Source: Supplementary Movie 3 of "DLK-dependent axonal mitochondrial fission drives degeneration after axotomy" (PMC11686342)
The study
The authors cut single axons of cultured human iPSC-derived glutamatergic neurons (i3Neurons) with a two-photon laser and film the response of the axon, its mitochondria and the cell body, testing which signals are involved.

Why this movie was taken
It is the treated half of a pair on calcium; Movie 2 is the DMSO control. Neurons were loaded with Fluo-4 AM, a dye that brightens when calcium rises, and pretreated for about 1 h with BAPTA-AM, a cell-permeable calcium chelator. Single panel, one axon running across the field; dye intensity is shown in a blue-to-purple colour scale (full scale not given). The cut site and the direction of the cell body are not labelled. The printed clock runs 00:00 to 06:55; it is marked 'sec' but fits min:sec, about 5 s per frame over 84 frames. The methods state every 2 s for 2 min, so timing is not fully certain. Scale bar 25 µm.

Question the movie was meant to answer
With the chelator present, does the calcium signal in the axon change after laser cutting, and if so when and where?

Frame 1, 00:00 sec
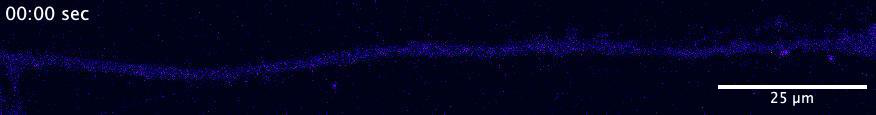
This is a single axon of a human iPSC-derived glutamatergic neuron, a thin tube of cytoplasm that depends on its cell body for supplies and on its membrane to keep calcium out. In neurons generally, resting cytosolic calcium is near 100 nM against millimolar levels outside; pumps and exchangers hold that gradient, while the ER and mitochondria take up and store calcium. Cutting an axon normally lets calcium flood in through the torn membrane, and depolarisation can open voltage-gated channels further along. That rise can drive cytoskeletal breakdown, membrane resealing and injury signalling.

Here BAPTA, trapped inside the cell once esterases cleave its AM groups, should bind incoming calcium before it builds up or spreads. Its capacity is finite, though, so a sustained leak could still overwhelm it.

At this moment the axon appears uninjured and at rest: Fluo-4 is dim and fairly even along its continuous length, with no gap, swelling or local calcium hotspot. The axon meets a side process at one end and looks broader and more diffuse at the other, perhaps where neurites overlap. The low signal fits buffered resting calcium, but ordinary rest or weak dye loading would look similar, so the response to cutting is the real test.

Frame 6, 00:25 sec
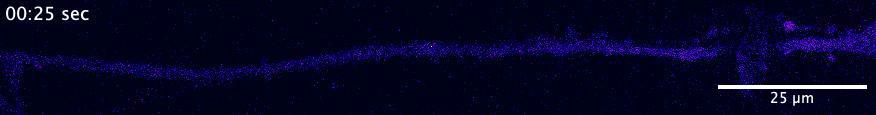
The axon has just been severed, and calcium is probably entering both open ends. It stayed intact and evenly dim through 00:20, then by 00:25 a gap of about 10 µm separates two stumps, so the cut falls within one frame interval. Fluo-4 rises in both. In the long stump it has about doubled at the tip and the rise fades out over roughly 30 µm; the thicker short stump gains about as much relative to its own starting level, most strongly next to the cut. A small bead on a thin neighbouring process also lights up about three-fold, perhaps because that process was damaged too.

A rise steepest at both cut ends points to millimolar external calcium crossing the torn membrane, though retraction packing dye into the stumps could add to the signal. The straight-sided patch in the gap extends well beyond the axon's width, so it is more likely laser-altered substrate than spilled dye or axon debris; the paired DMSO movie shows a similar mark beside its cut.

Beyond about 40 µm along the long stump, Fluo-4 is still near baseline. That fits BAPTA capturing calcium near the wound, but calcium may simply not have spread yet. The chelator has therefore not abolished the response; whether it contains or delays it remains open.

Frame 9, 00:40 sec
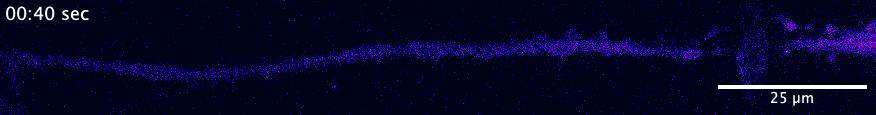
Calcium is spreading away from the cut in both stumps. In the short stump, the part next to the wound was brightest at 00:25, while the broad part 10-15 µm back peaks at about 2.5 times its starting level around 00:35 and has begun to ease. That order fits calcium entering at the tear and moving inward; thicker cytoplasm holding more dye makes the broad part look brighter still.

The long stump responds about as strongly for its size. Its Fluo-4 maximum has shifted from the tip to about 10-25 µm behind it, where the signal is a little over twice the resting level, including in short side protrusions. A rise of at least half reaches about 35-40 µm, with a faint increase to about 65 µm. The tip draws back by about 2-3 µm and thins behind a small terminal bead, probably as the severed cytoskeleton loses tension or breaks down.

Beyond about 70 µm the long stump is still close to baseline 15 s after injury. In the paired DMSO movie, axons brighten two- to four-fold along the whole visible stump, roughly 145 µm, within one frame of the cut. The gradual spread here therefore fits BAPTA slowing the free calcium rise, although that is one field against another.

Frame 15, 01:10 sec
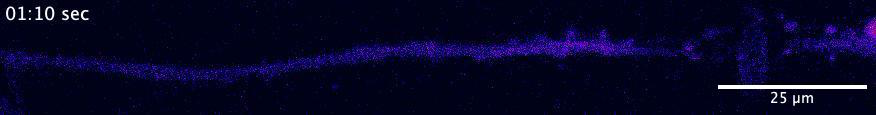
Forty-five seconds after the cut, the calcium rise is moving slowly outward along the long stump. Fluo-4 peaked at about 2.7 times its resting level 20-30 µm behind the wound around 00:55-01:05 and is now holding or easing there, while the axon 30-60 µm away is still climbing. The rise has reached half above baseline to about 60 µm; beyond about 85 µm it stays close to baseline. Covering some 60 µm in 45 s is far slower than regenerative calcium waves in other cells, which usually travel tens of micrometres per second. It fits calcium passing from BAPTA molecule to BAPTA molecule, with free calcium appearing only as the chelator fills.

Nearest the wound the signal is already falling. The last 10 µm of this stump thins and dims to a faint strand ending in small beads, probably as its cytoskeleton fails and cytoplasm draws back. Less dye there would lower the signal whatever the calcium level.

In the short stump the earlier rise does not last: the shaft dims, while a rounded body beside it brightens progressively, most clearly by 01:05. It could be a swelling or bleb with failing calcium control, or a neighbouring neurite.

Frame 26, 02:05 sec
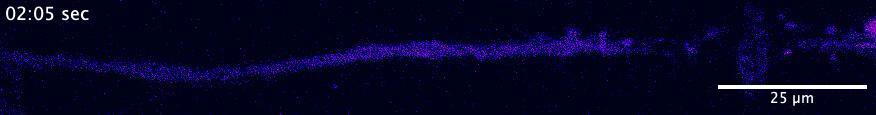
The crest of the calcium rise has moved outward along the long stump. Between 01:10 and 02:05 Fluo-4 falls 20-30 µm behind the wound, from about 2.6 to 2.1 times rest, while the stretch about 50-60 µm from the cut climbs from about 1.6 to 2.2 times and becomes the brightest relative to its own starting level. Beyond about 85 µm the axon has risen only slightly. Near and far segments changing in opposite directions, with the laser mark in the gap constant, argue against a focus change or bleaching.

The spread is slow and broad, so it looks more like buffered diffusion than a regenerative wave. BAPTA diffuses nearly as fast as free calcium [PMC4335178], so it can carry bound calcium away from the wound and raise the free level farther on as the local chelator fills. The falling signal at the wound suggests entry there has slowed or that calcium is being pumped out. Movement of dye along the axon could contribute.

The strand at the tip fades into fragments, leaving its bead in place, so the full-width end of the stump now lies about 12 µm behind the original cut face. In the short stump, the broad, diffuse shaft narrows to a thin, dim line, suggesting cytoplasm or dye is being lost. The rounded body reached its maximum around 01:30 and is now fading, though still bright.

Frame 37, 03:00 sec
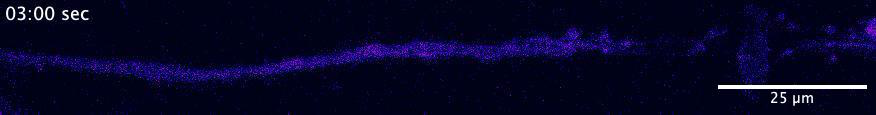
Calcium continues its slow advance along the long stump. By 03:00 Fluo-4 has risen to about 2.1 times rest at 70-80 µm from the cut and about 1.8 times at 80-90 µm, up from roughly 1.5 and 1.35 times a minute earlier. The 50-60 µm stretch crested near 02:30, and the first 30 µm behind the wound keeps declining. The brighter patch at 55-65 µm is therefore part of a moving rise, not an isolated flicker. Beyond about 95 µm the change is still small.

The leading edge has covered about 90 µm in two and a half minutes, near 0.5 µm per second. That pace is compatible with diffusion of calcium held back by binding to BAPTA and native buffers. A regenerative wave would be expected to cross the field within seconds. Slow recruitment of local channels or stores cannot be excluded.

The severed tip keeps breaking down: its bead is compact until about 02:30, then loses its shape and leaves faint, slanted fragments in the gap. The short stump remains a thin strand, dimmer than before the cut, which points to lost dye or cytoplasm as well as lower calcium. Its rounded neighbour continues to fade.

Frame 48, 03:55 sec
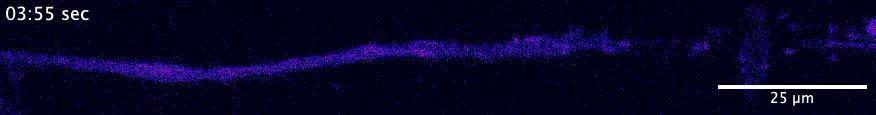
The slow calcium rise has now crossed the long stump and crests far from the wound. Fluo-4 80-90 µm from the cut reaches about 2.7 times rest, as high as the earlier peak near the wound, and the axon at 90-115 µm brightens as well. This stretch was already rising at 03:00, and nearer segments crested earlier in order of distance, so the remote peak is the far end of a travelling rise.

The advance averages about 0.5 µm per second, in the range expected for strongly buffered diffusion. The last part is less simple: segments from about 90 to 115 µm climb steeply almost together around 03:20-03:35, and the crest has not weakened with distance. Voltage-gated entry, reversed sodium-calcium exchange or store release could therefore be adding calcium locally as BAPTA fills. The segment at 80-95 µm was already thicker, which makes it stand out, but each stretch rises relative to its own starting level.

Near the wound the signal has fallen well below its peak, to about 1.3-1.7 times rest 10-30 µm behind the original cut face. The shaft there broadens from about 2 to 3 µm at 30-40 µm, with a strand-like ridge along its upper edge, perhaps swelling, blebbing membrane or a loosened neighbouring process. The short stump changes little.

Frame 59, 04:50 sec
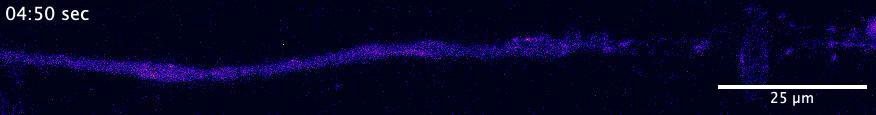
Calcium has stopped rising in most of the long stump, and its gradient has reversed: the axon far from the wound now carries more signal than the wound end. Fluo-4 80-100 µm from the cut stays near 2.5 times rest and the crest has edged outward, with 100-110 µm now just over twice rest and 110-120 µm still creeping up. Between 10 and 50 µm the signal continues to fall, to about 1.1 times rest nearest the wound and 1.5-1.7 times farther in.

Such a reversal is hard to explain if calcium were still pouring in at the cut. More likely, entry through the wound has slowed, perhaps by resealing, while calcium already inside spreads and is pumped out. The high remote level could be calcium still bound up with mobile BAPTA, or some continuing local entry. The brightest stretches coincide with broader ones, so thickness adds to their appearance.

Near the wound, small bright spots flicker along the ridge on the upper edge, but none grows into a spreading signal. The stump's end does not retract noticeably further and the tip fragments stay in place, so the early breakdown has slowed. The short stump remains thin and dim, its rounded neighbour still visible but well below its peak.

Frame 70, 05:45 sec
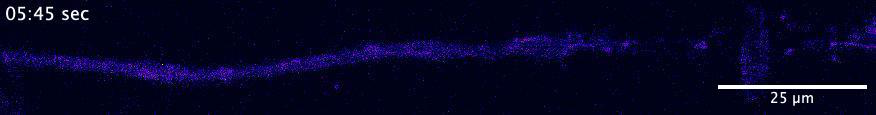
Calcium is now declining along the long stump. Fluo-4 at 110-120 µm crested last, around 05:05-05:10, and since then the whole visible length has eased: the 80-90 µm stretch falls from about 2.5 to 2.05 times rest by 05:45, and 10-20 µm behind the original cut face the signal is back at its pre-cut level. The laser mark in the gap barely changes, so a focus shift is not the main cause, though dye bleaching or loss could add to the fall.

Pumps and exchangers are probably clearing calcium faster than it enters, which would require the wound to be at least partly closed. A progressive overload of BAPTA looks less likely, since the level falls without a second rise.

Beyond the gap, the rounded body beside the short stump continues its steady loss of signal and is close to its starting level. Its calcium may be recovering, or it may be leaking dye as its membrane fails; Fluo-4 intensity alone cannot separate these. The long stump's end and the fragments in the gap stay in place, so neither retraction nor regrowth is evident.

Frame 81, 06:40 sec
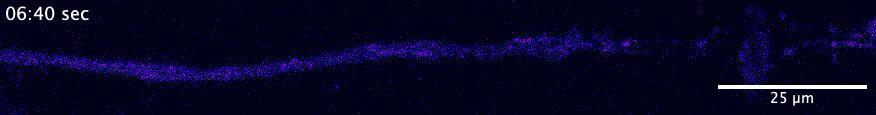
The decline has slowed, leaving the long stump with little extra calcium near the wound and a moderate rise farther away. From 05:50 to 06:40 Fluo-4 fluctuates without a clear trend: about the pre-cut level 10-20 µm behind the original cut face, 1.1-1.3 times rest at 20-50 µm, and about 1.7-2 times rest at 70-115 µm. The stretch about 80-95 µm from the wound fades into its surroundings around 06:05, stands out again at 06:30 and softens by 06:40, within this flicker.

Recovery that is most complete beside the cut suggests that little calcium now enters there, so the membrane has probably resealed at least in part. Farther along, what remains may leave slowly because calcium bound to BAPTA acts as a reservoir that pumps must drain. A small, matched leak could give the same steady level, and dye saturation is unlikely at such low intensity. The last 10 µm lies below its starting level because little cytoplasm remains there.

The ridge along the stump's upper edge and the beads in the gap keep their places, so structural breakdown has largely stalled, with no clear retraction or regrowth.

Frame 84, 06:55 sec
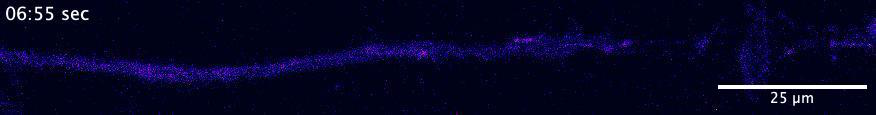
The severed axon ends the movie partly recovered, about six and a half minutes after the cut, with no late surge or second wave. Fluo-4 is near its pre-cut level 10-50 µm behind the original cut face and still about 1.5-2 times rest at 70-115 µm. A spot about 50 µm from the wound and a bead in the gap brighten only briefly, no more than the usual flicker, and the stump's end stays in place.

The return towards baseline beside the cut offers a clue to the membrane. A fully open end should keep calcium high there, or let small diffusible dye escape until the shaft goes dark. The shaft instead keeps about its original dim signal, which favours at least partial resealing. Dye bound to protein or held in organelles could persist as well, so this is only suggestive.

Overall, calcium rose first at the cut, then spread along more than 100 µm of axon over about three minutes as a slow travelling rise of two- to three-fold, and afterwards declined. In the paired DMSO movie the whole visible stump brightens two- to four-fold within one frame and then decays. The contrast suggests that BAPTA delays and slows the calcium rise along the axon without preventing it, but it rests on one field for each treatment.

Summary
An axon keeps cytosolic calcium low with an intact membrane, pumps and stores; here BAPTA adds a mobile but finite buffer. Until 00:20 the axon was continuous and evenly dim. By 00:25 it was severed, and Fluo-4 rose within one frame interval in both stumps, steepest at the cut ends, probably as calcium entered through torn membrane. In the long stump the rise then travelled slowly outward. It crested about 20-30 µm from the cut near 01:00, at 50-60 µm near 02:30, at 80-90 µm near 03:55 and at 110-120 µm near 05:10, at about two to nearly three times rest, while the wound end was already declining. The whole stump eased after about 05:10 and levelled off, near baseline beside the wound and still raised farther away at 06:55. The short stump peaked around 00:35, then thinned and dimmed below its starting level; a rounded body beside it brightened until about 01:30 and then faded steadily. The long stump's tip thinned, beaded and fragmented over the first three minutes, then largely stabilised.

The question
Yes, the signal changes with the chelator present. Fluo-4 rises in both stumps between 00:20 and 00:25, first at the cut. At 01:10 the rise is strongest 20-30 µm away; by 03:00 it has reached about 90 µm and by 03:55 it crests at 80-90 µm, an advance of about 0.5 µm per second. It remains visible far from the wound at 05:45 and 06:55. In the DMSO movie the whole visible stump, roughly 145 µm, brightens two- to four-fold within one frame and then decays. BAPTA therefore appears to delay and slow the rise along the axon more than it prevents it. One field for each treatment, with more axons in the control, cannot give the size of the effect; that needs matched dye loading and intensity scale, and measured traces from several axons.

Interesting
1. The calcium rise crosses more than 100 µm at about 0.5 µm per second, far slower than a regenerative wave. Mobile BAPTA filling from the wound outward could do this, since it diffuses nearly as fast as free calcium [PMC4335178]. The crest does not weaken with distance and the last 25 µm brightens almost together, so local channel entry or store release may add. The front is clear, its cause unknown. Varying BAPTA dose, and blocking channels or stores, would test it.

2. The wound end recovers while the far axon is still high, so the gradient reverses by 04:50. Entry at the cut probably stopped early, perhaps by resealing. The reversal is clear; resealing is inferred. Adding a membrane-impermeant dye at set times after the cut, with a calcium-insensitive co-dye to correct for dye loss, would test it.

3. The long stump's tip beads and fragments, and the shaft behind it broadens, although calcium there is falling. Mechanical or laser damage may suffice, or the brief early rise may have triggered it. The breakdown is clear, its calcium dependence uncertain. Cutting in calcium-free medium or with calpain inhibitors, while imaging microtubules, would help.

